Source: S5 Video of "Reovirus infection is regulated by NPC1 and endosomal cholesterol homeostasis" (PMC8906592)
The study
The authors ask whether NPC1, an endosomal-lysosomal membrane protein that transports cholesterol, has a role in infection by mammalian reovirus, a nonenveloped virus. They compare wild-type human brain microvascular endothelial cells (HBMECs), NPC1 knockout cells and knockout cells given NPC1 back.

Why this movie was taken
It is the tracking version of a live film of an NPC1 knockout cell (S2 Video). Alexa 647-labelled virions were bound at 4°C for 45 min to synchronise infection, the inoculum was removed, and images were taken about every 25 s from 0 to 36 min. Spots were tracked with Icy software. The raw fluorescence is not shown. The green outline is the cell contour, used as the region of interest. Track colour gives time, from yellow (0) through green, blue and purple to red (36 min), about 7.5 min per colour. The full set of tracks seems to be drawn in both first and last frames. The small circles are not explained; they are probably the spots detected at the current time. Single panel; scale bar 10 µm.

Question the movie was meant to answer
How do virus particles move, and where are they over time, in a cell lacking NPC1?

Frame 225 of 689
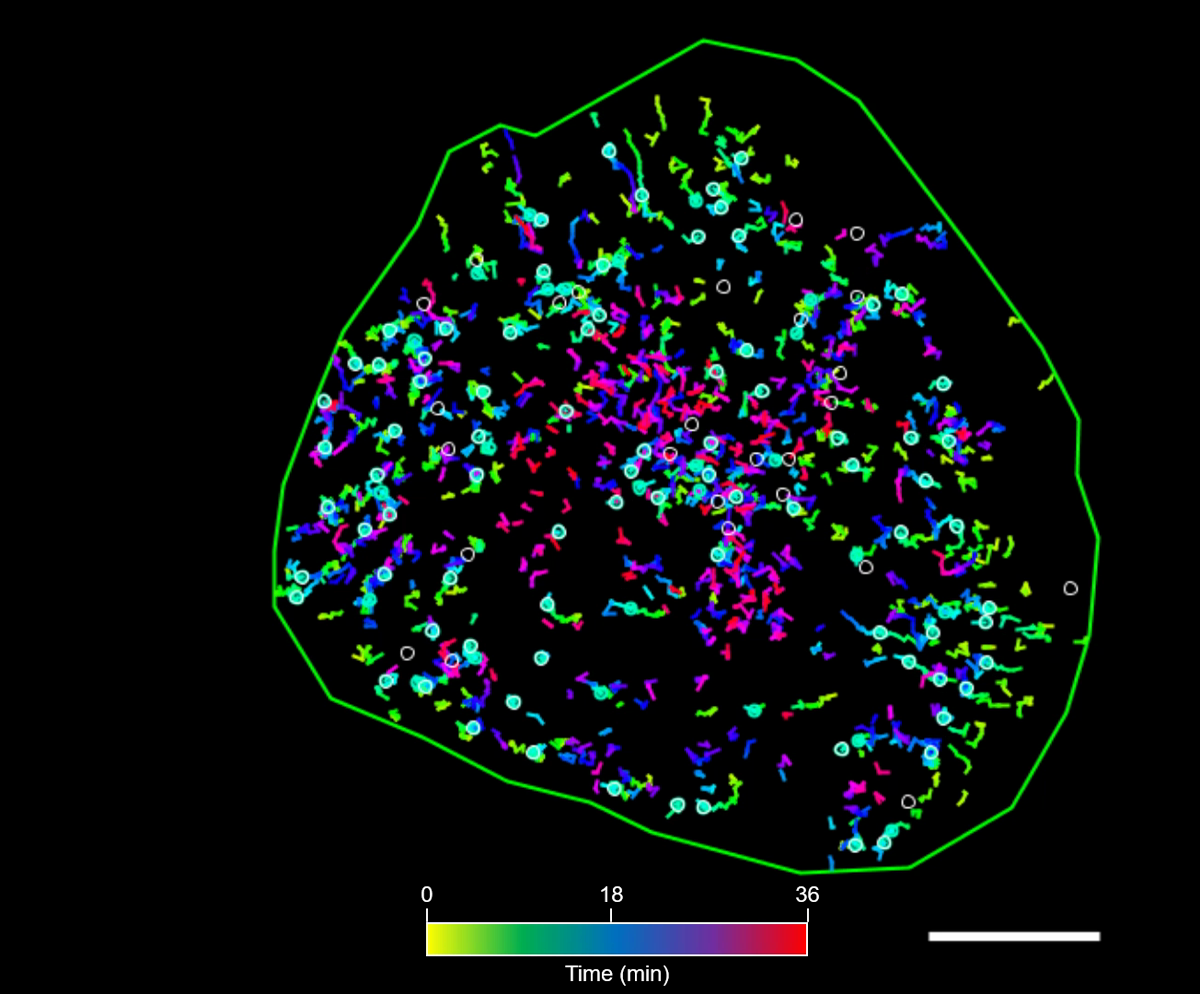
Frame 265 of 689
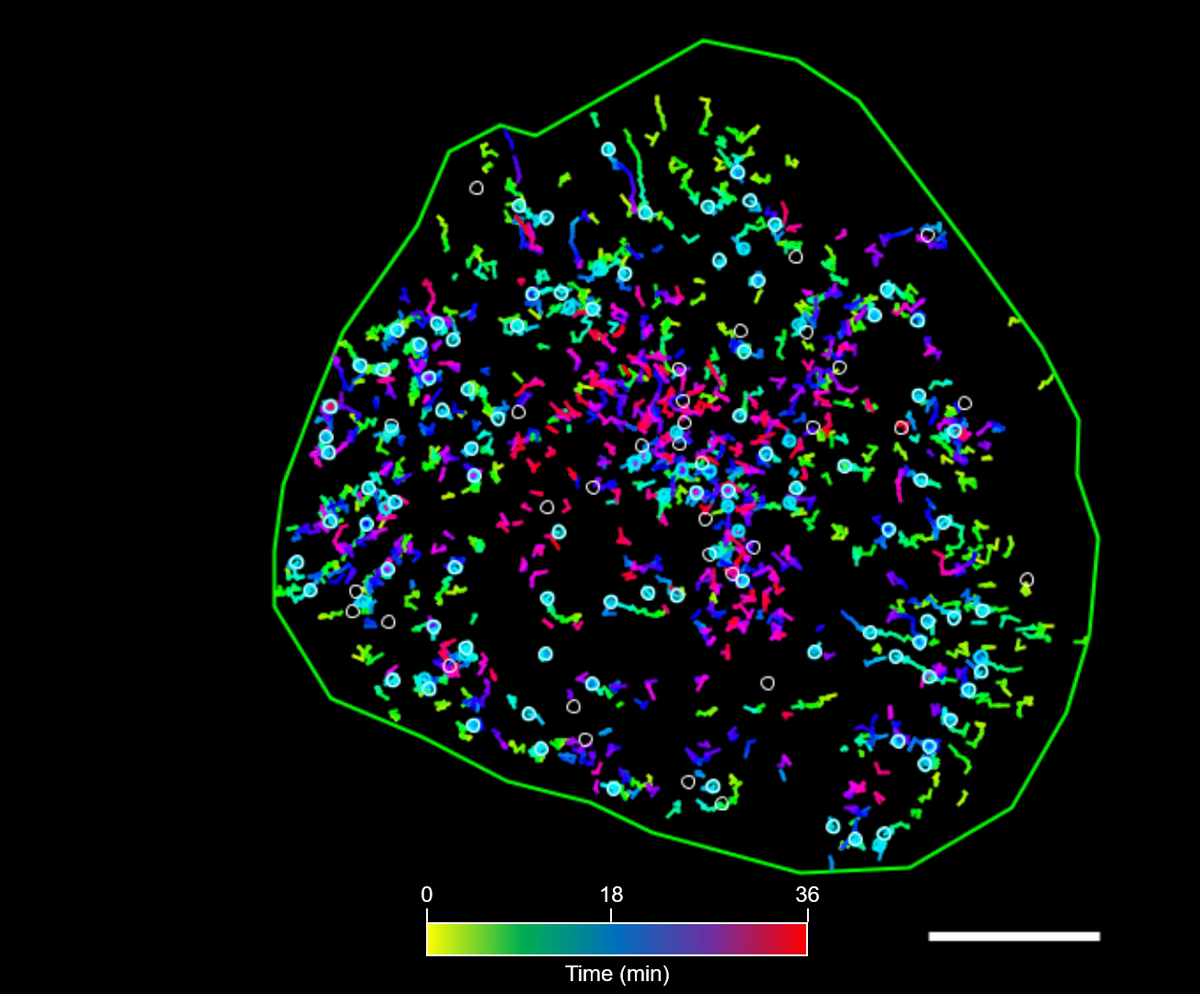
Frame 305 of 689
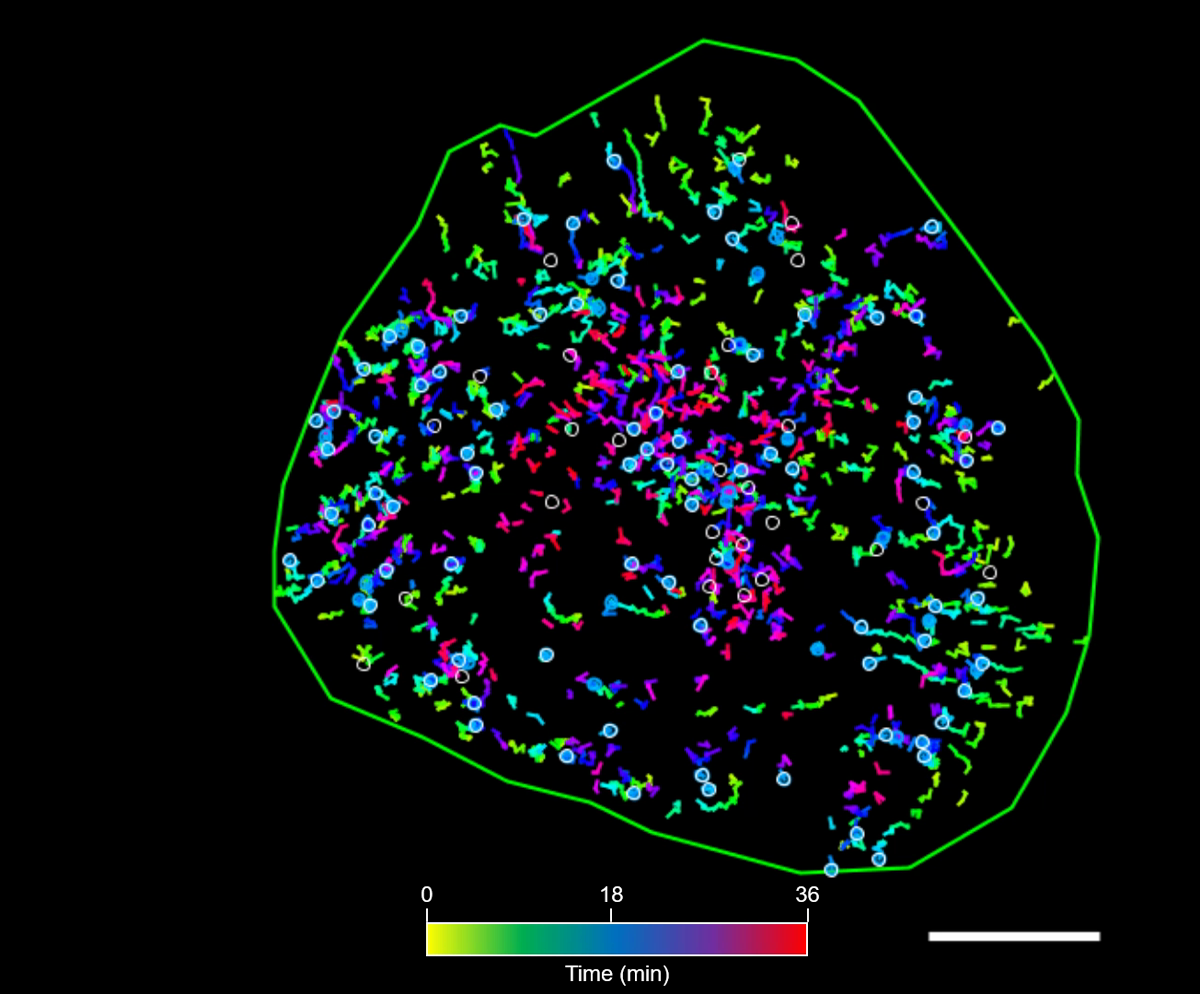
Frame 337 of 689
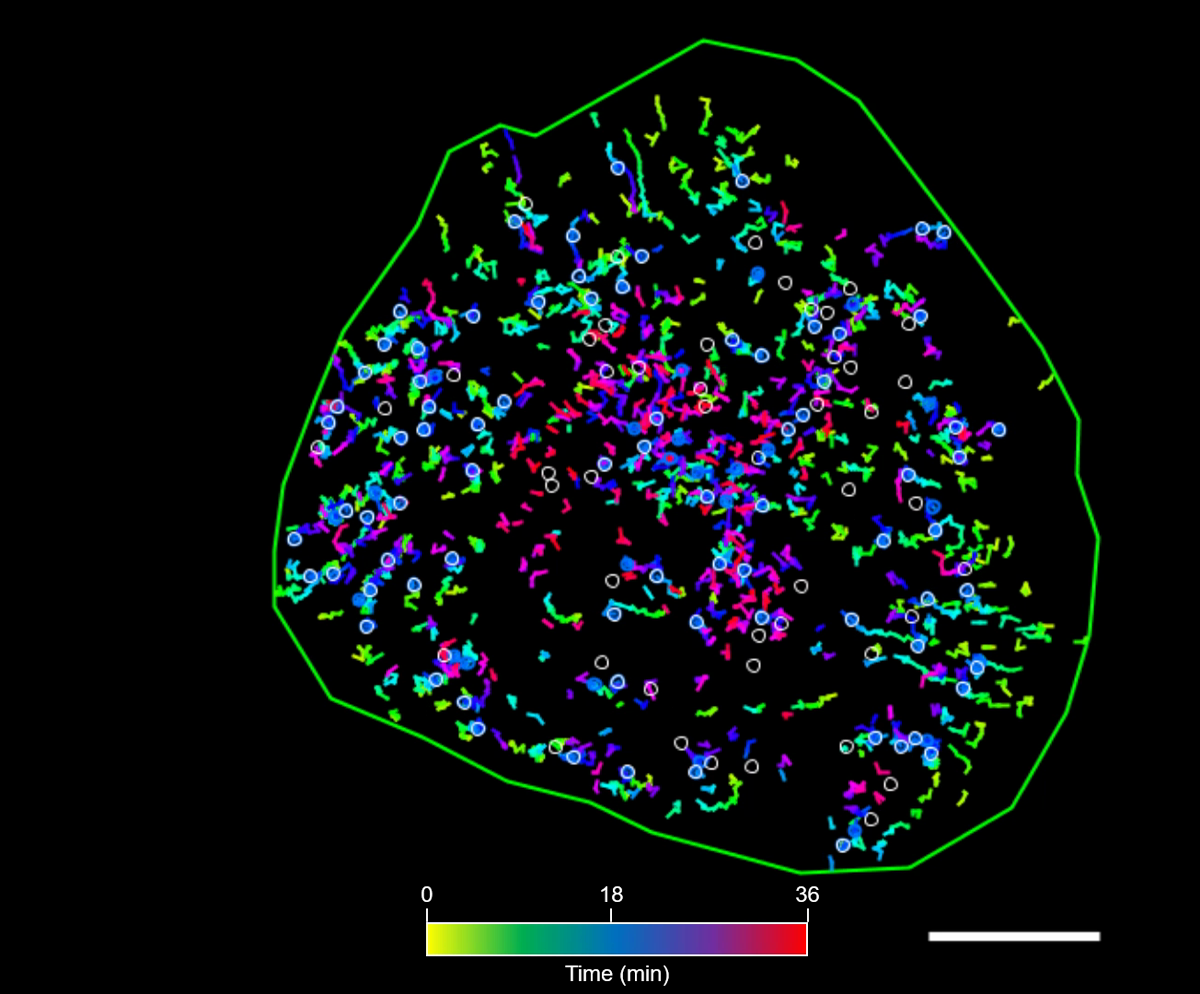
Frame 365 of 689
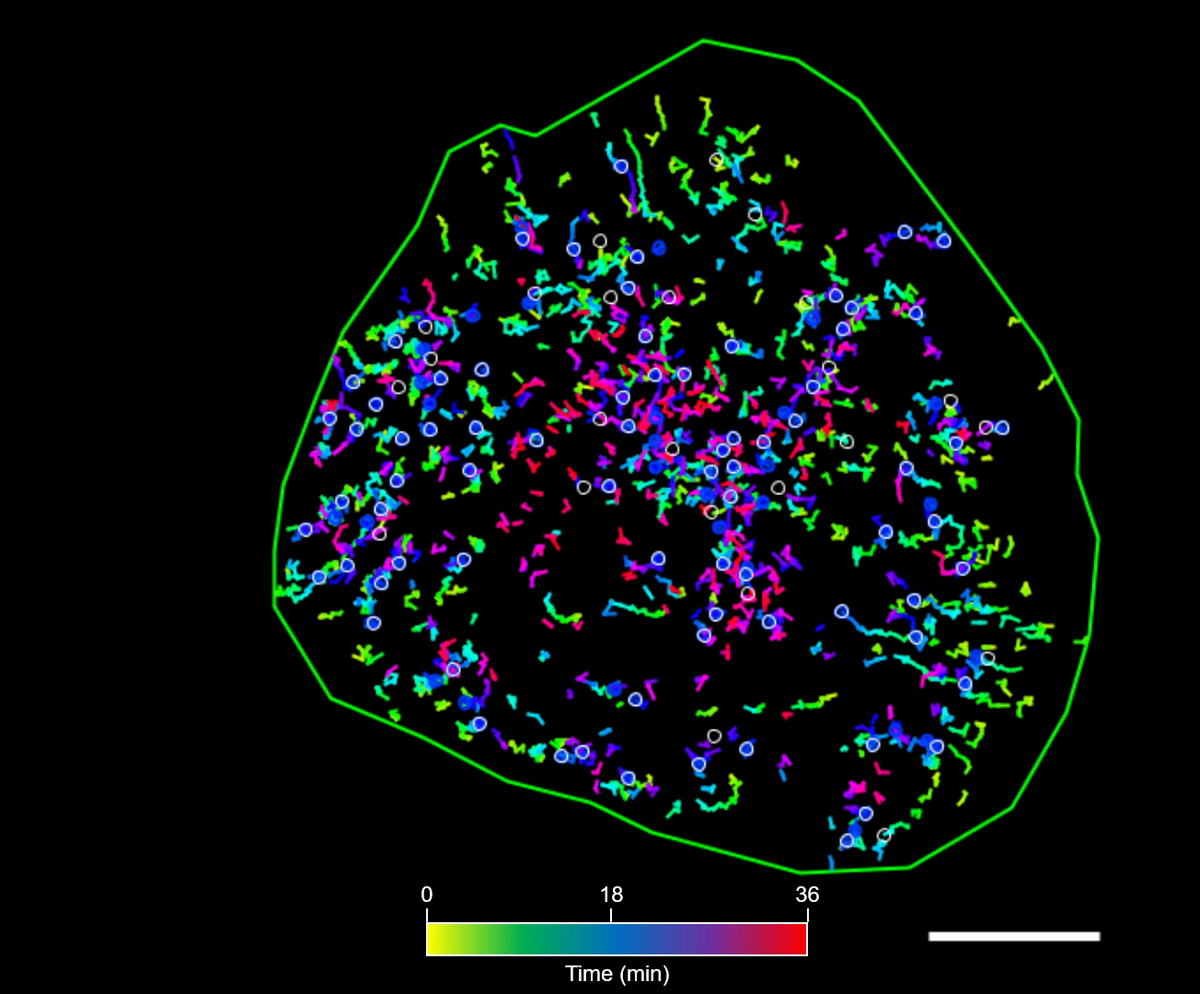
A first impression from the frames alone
The steadiest long-range mover in the cell is never linked into a track. Frames: a detection appears on the right outline around frame 214 and moves inward in nearly even steps for about 6 µm or more over roughly 4 min (about 0.025-0.03 µm per second). Other virions are linked, but no path is drawn for this one. The bright upper-right clumps reported in the raw film are missed too. Inference: the linking settings may favour jittering particles over directed ones, so the track map would under-report directed transport. Biologically, a virion that first appears at the outline some 6 min after warming and then moves at constant speed could be riding actin flow along a filopodium or retraction fibre. Surface-bound papillomavirus is known to surf this way at similar speed. It could also be carried by a withdrawing margin.

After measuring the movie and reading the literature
Virus dot glides to retracting cell, then stops
In one cell, one faint virus-sized dot travels about 10 micrometres at an almost constant speed, probably over ground the cell has pulled back from and along a thin leftover strand, and stops near the cell body's edge; the published tracking detected it but drew no path for most of its way.

Missing tests first: there is no actin or membrane marker, no drug, no surface-virus label and no rerun of the tracker, so mechanism is untested. The case is 1 particle in 1 of 3 cells.

In the track movie a ring crosses from the right outline inward without a drawn path for 11 consecutive segments; its last two rings overlap or may join a drawn track. Over 12 steps it is the farthest mover in S5. The raw film of the same cell, registered frame for frame, shows a faint virus-sized spot moving with it. The observation is real.

The raw film also changes its meaning. The spot does not arise at the cell outline: it enters from the image edge at frame 16, and the ring begins where it crosses the region of interest. It covers about 10 µm in 400 s, 0.025 µm/s, equally fast in both halves. Brightfield shows the margin lying inside the fixed green outline and withdrawing in arcs separated by tails. A thin line lies along the path and is there before the spot; it beats parallel shifts over the whole path but not in the inner part, where 3 of 91 score higher. The spot is several times faster than the margin, then stays put for about 20 frames, 1-1.5 µm inside the edge. One of two margin traces was too unstable to use. Fig 3B at 8 min shows a dot within about 0.5 µm of the predicted place, outside the membrane the authors drew.

The best reading is a virion carried along a retraction fibre. Speed and geometry resemble HPV-16, which surfs at 2.2±0.8 µm/min. A thin unseen lamella is the main rival.

The claim about the tracker does not hold as stated. Methods name both diffusive and directed motion, and straight inward tracks are drawn. Drawn links fall with step length in S5, but much less in S6, and long pairs include false ones, so why this particle was lost stays open.

No clean repeat was found. Of 10 steady chains in three cells, two were inspected; the wild-type one looks carried by its margin. Nothing can be said about NPC1. A fish reovirus is known on actin-rich protrusions; I found no such report for mammalian reovirus. What remains new is a single candidate case, plus a caution that the fixed outline counts ground outside the cell as cell. Decisive tests: LifeAct and a membrane marker, with blebbistatin or latrunculin, and a surface-virus label.

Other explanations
1. Transport in or on a very thin lamella, or in a neighbouring cell's sheet. For: brightfield cannot exclude it, early margin unclear, stop lies 1-1.5 µm inside the edge. Against: the authors' 8-min contour excludes the dot and motion ends near the edge. 28%.
2. Carried by the withdrawing margin. Against: spot 5.8 px/frame, margin about 0.5-1.5. 6%. It does fit the S1 mover by eye.
3. Free particle drifting in medium. Against: slow constant speed on one line, then arrest at the cell. 4%.
4. Different spots joined. Against: continuous kymograph line, 0 chains in 3 shuffled nulls. 2%.
5. Icy predicted detections without a spot: considered because of the even steps, refuted by the raw film.

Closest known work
Nearest opened: PMC2518865. Nonenveloped HPV-16 pseudovirus moves toward the cell body along filopodia or retraction fibres at 2.2±0.8 µm/min (n = 242), matching actin flow and blocked by actin/myosin drugs. Same: direction, geometry, speed class (here 1.5 µm/min). Differs: virus, cell, n = 1, no drug or marker. It reports that SV40 only diffused on protrusions, so surfing cannot be assumed for any virus.
PMC6256031 (opened): aquatic reovirus in fish cells lies on actin-rich protrusions, then shows slow directed motion (0.06±0.04 µm/s, n = 10) in the periphery, described as cytoplasmic.
Not opened, seen in listings: PMC8041799, PMC7065821, PMC6773860 (mammalian reovirus entry), PMC13271742 (HPV matrix to surface).
Left as new: a single candidate case for mammalian reovirus.

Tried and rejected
Virtual Icy detections: rejected, real spot in raw film. Entry at the cell outline: rejected, spot comes from the image edge. Tracker blind to directed motion: not supported. Step-length gating as the cause: suggested by S5 but weakened by S6 and by drawn 14 px steps, so dropped as a conclusion. First S3 search swamped by noise (1540 spots/frame, nulls 124-147); repeated with higher thresholds, 3 real vs 0 null, though 0 real at the highest threshold. The search recovers the known particle in S2 as its top hit. S1 mover not counted as a repeat.

